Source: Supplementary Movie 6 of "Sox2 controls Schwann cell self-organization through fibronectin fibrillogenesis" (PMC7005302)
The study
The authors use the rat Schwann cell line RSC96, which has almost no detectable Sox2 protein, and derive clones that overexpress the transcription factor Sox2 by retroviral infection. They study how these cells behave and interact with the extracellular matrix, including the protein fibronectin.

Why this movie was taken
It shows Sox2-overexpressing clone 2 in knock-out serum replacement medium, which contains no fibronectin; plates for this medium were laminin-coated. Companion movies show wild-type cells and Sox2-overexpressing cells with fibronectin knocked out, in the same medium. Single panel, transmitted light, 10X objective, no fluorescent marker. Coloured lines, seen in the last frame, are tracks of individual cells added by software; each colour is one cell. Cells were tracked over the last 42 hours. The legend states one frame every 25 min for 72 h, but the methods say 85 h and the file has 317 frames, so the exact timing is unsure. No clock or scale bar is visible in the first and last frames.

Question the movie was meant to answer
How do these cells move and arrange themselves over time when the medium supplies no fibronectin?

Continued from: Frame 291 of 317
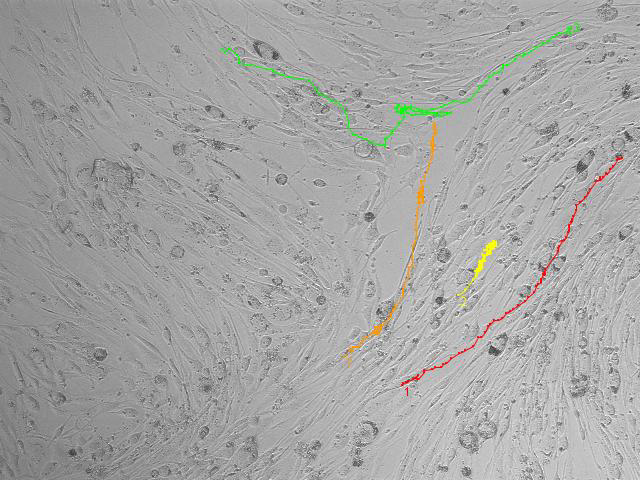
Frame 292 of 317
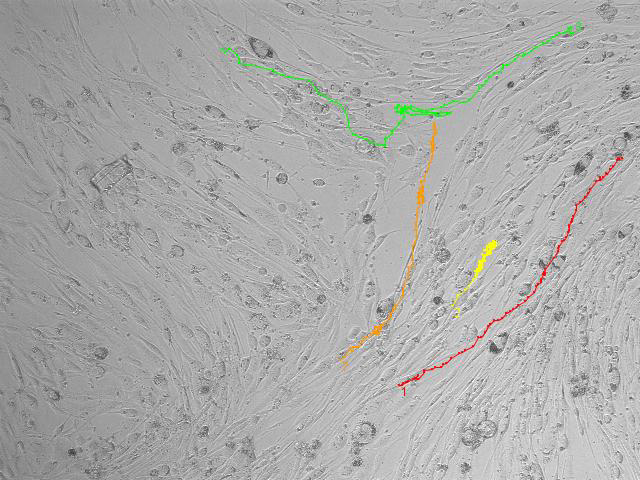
The Sox2-high cells hold their streams across this single frame step, while the former shuttler in the steep stream continues its escape. Its track lengthens again down the local axis, by more than the small advances of the two long-running cells below it, whose paths stay aligned with their neighbours. The cell on the curved upper strands barely progresses. The former shuttler's leading end has therefore outlasted its earlier reversals, probably through steadier Rac-driven protrusion and adhesion, or because a neighbour gave way; one step cannot show how long this will persist.

In the left-hand stream, spindle cells and rounded granular bodies keep nearly the same places and diagonal axis. Their outlines look sharper, but a focus change probably explains this, so it is not new spreading or matrix. Differences in progress among these cells still point to local control, without separating self-made fibronectin from laminin adhesion and contact guidance.

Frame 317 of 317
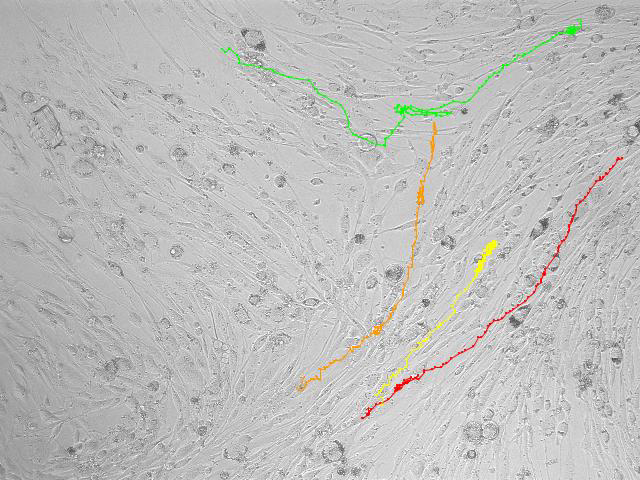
The former shuttler in the steep stream now turns its escape into a long, sustained run, so persistence can last well beyond a first step. It advances quickly toward the lower left, then slows as it nears the right-hand runner's path. That runner pauses first, adding jitter at one spot, and later resumes along the same axis. The third runner keeps advancing in uneven steps, while the cell on the curved upper strands mostly dithers in place.

A large dark granular cell moves up beside the right-hand path as another descends nearby. The runners' shared heading is therefore not a field-wide direction: alignment sets the axis, and each cell's polarity probably selects its direction.

Sox2-high cells thus finish as regional streams with continuing two-way migration, without supplied fibronectin. Self-made fibronectin may support the long runs, but laminin adhesion and contact guidance remain alternatives; only the knockout comparison can test its contribution.

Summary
Sox2-high Schwann cells grip laminin, extend contractile processes and align with neighbours, while each cell's polarity probably sets its direction. Frame timing is uncertain. The first track appears at frame 154 of 317, which best fits tracks covering the last 42 h of an 85 h recording (about 16 min per frame), so the hours below are estimates.

At the start, cells form a loose, uneven network, with star-like nodes on open laminin. By about 15 h (frame 58), neighbours share local axes; local alignment keeps rising until about 23 h (frame 85), and by 21 h (frame 79) lateral, diagonal and steep streams meet near the centre. Soon after frame 58, one cell in the gap rounds up and becomes two, which fits division, so crowding grows at least partly from within. The streams persist while cells move both ways along them and sparse-edge nodes form and come apart. From about 41 h (frame 154), tracked cells jitter, pause, shuttle and run. By about 70 h (frame 260), some make long runs. At the end, four tracks follow stream axes over long distances, and aligned cells occupy most of the former lower-left gap. N-cadherin contacts and self-made fibronectin may contribute, but neither is visible.

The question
Without supplied fibronectin, these cells remain motile and arrange themselves into regional parallel streams rather than isolated clusters. The movie answers this descriptive question clearly: frames 58 to 79 show alignment developing, frames 203 to 260 show pauses, reversals and runs, and frame 317 shows long tracks bending with the streams. Three tracked cells head toward the lower left and one ends toward the upper right, so a shared axis does not impose one direction.

It answers the mechanism only partly. In the companion movies in the same medium, wild-type cells stay mostly in small, rounded clusters with short, winding tracks, and fibronectin-knockout Sox2 cells stay multipolar and form no streams, although they do move, on tracks that turn and loop. This makes laminin and Sox2 alone look insufficient and supports a role for self-made fibronectin. However, both companions start sparser and remain less crowded, so density is not excluded as part of the difference.

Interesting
First, the streams meet near the centre in a three-armed (trefoil, minus one-half) orientation defect, present by frame 58 and still recognisable around frame 203. In glioma, trefoils are also found where cell streams intersect (PMC12247727). The tracked upper cell turns and shuttles close to this junction (frames 215 to 261), perhaps because directional cues conflict. I am fairly sure of the geometry, less of the cause. Comparing reversal rates near and far from defects would test it.

Second, cells jitter for long periods, then run without an obvious field-wide trigger. Polarity may switch internally, neighbours may yield, or contacts may repel: in other work, Schwann-cell N-cadherin both holds cells together and presents Slit2/3 repulsion (PMC11052573). The behaviour is clear in four tracks, but that sample is small. Automated tracking with Rac and Rho biosensors, at several densities, could separate these causes.

Third, large rounded, granular cells are conspicuous late, and some granular cells moved along streams; one very large one crossed into the gap, reversed and left the field. They could be vacuolated, multinucleate, dividing or dying; I am unsure, and rounded cells were also present early. Nuclear, membrane and caspase live reporters would identify them and show whether they impede migration.

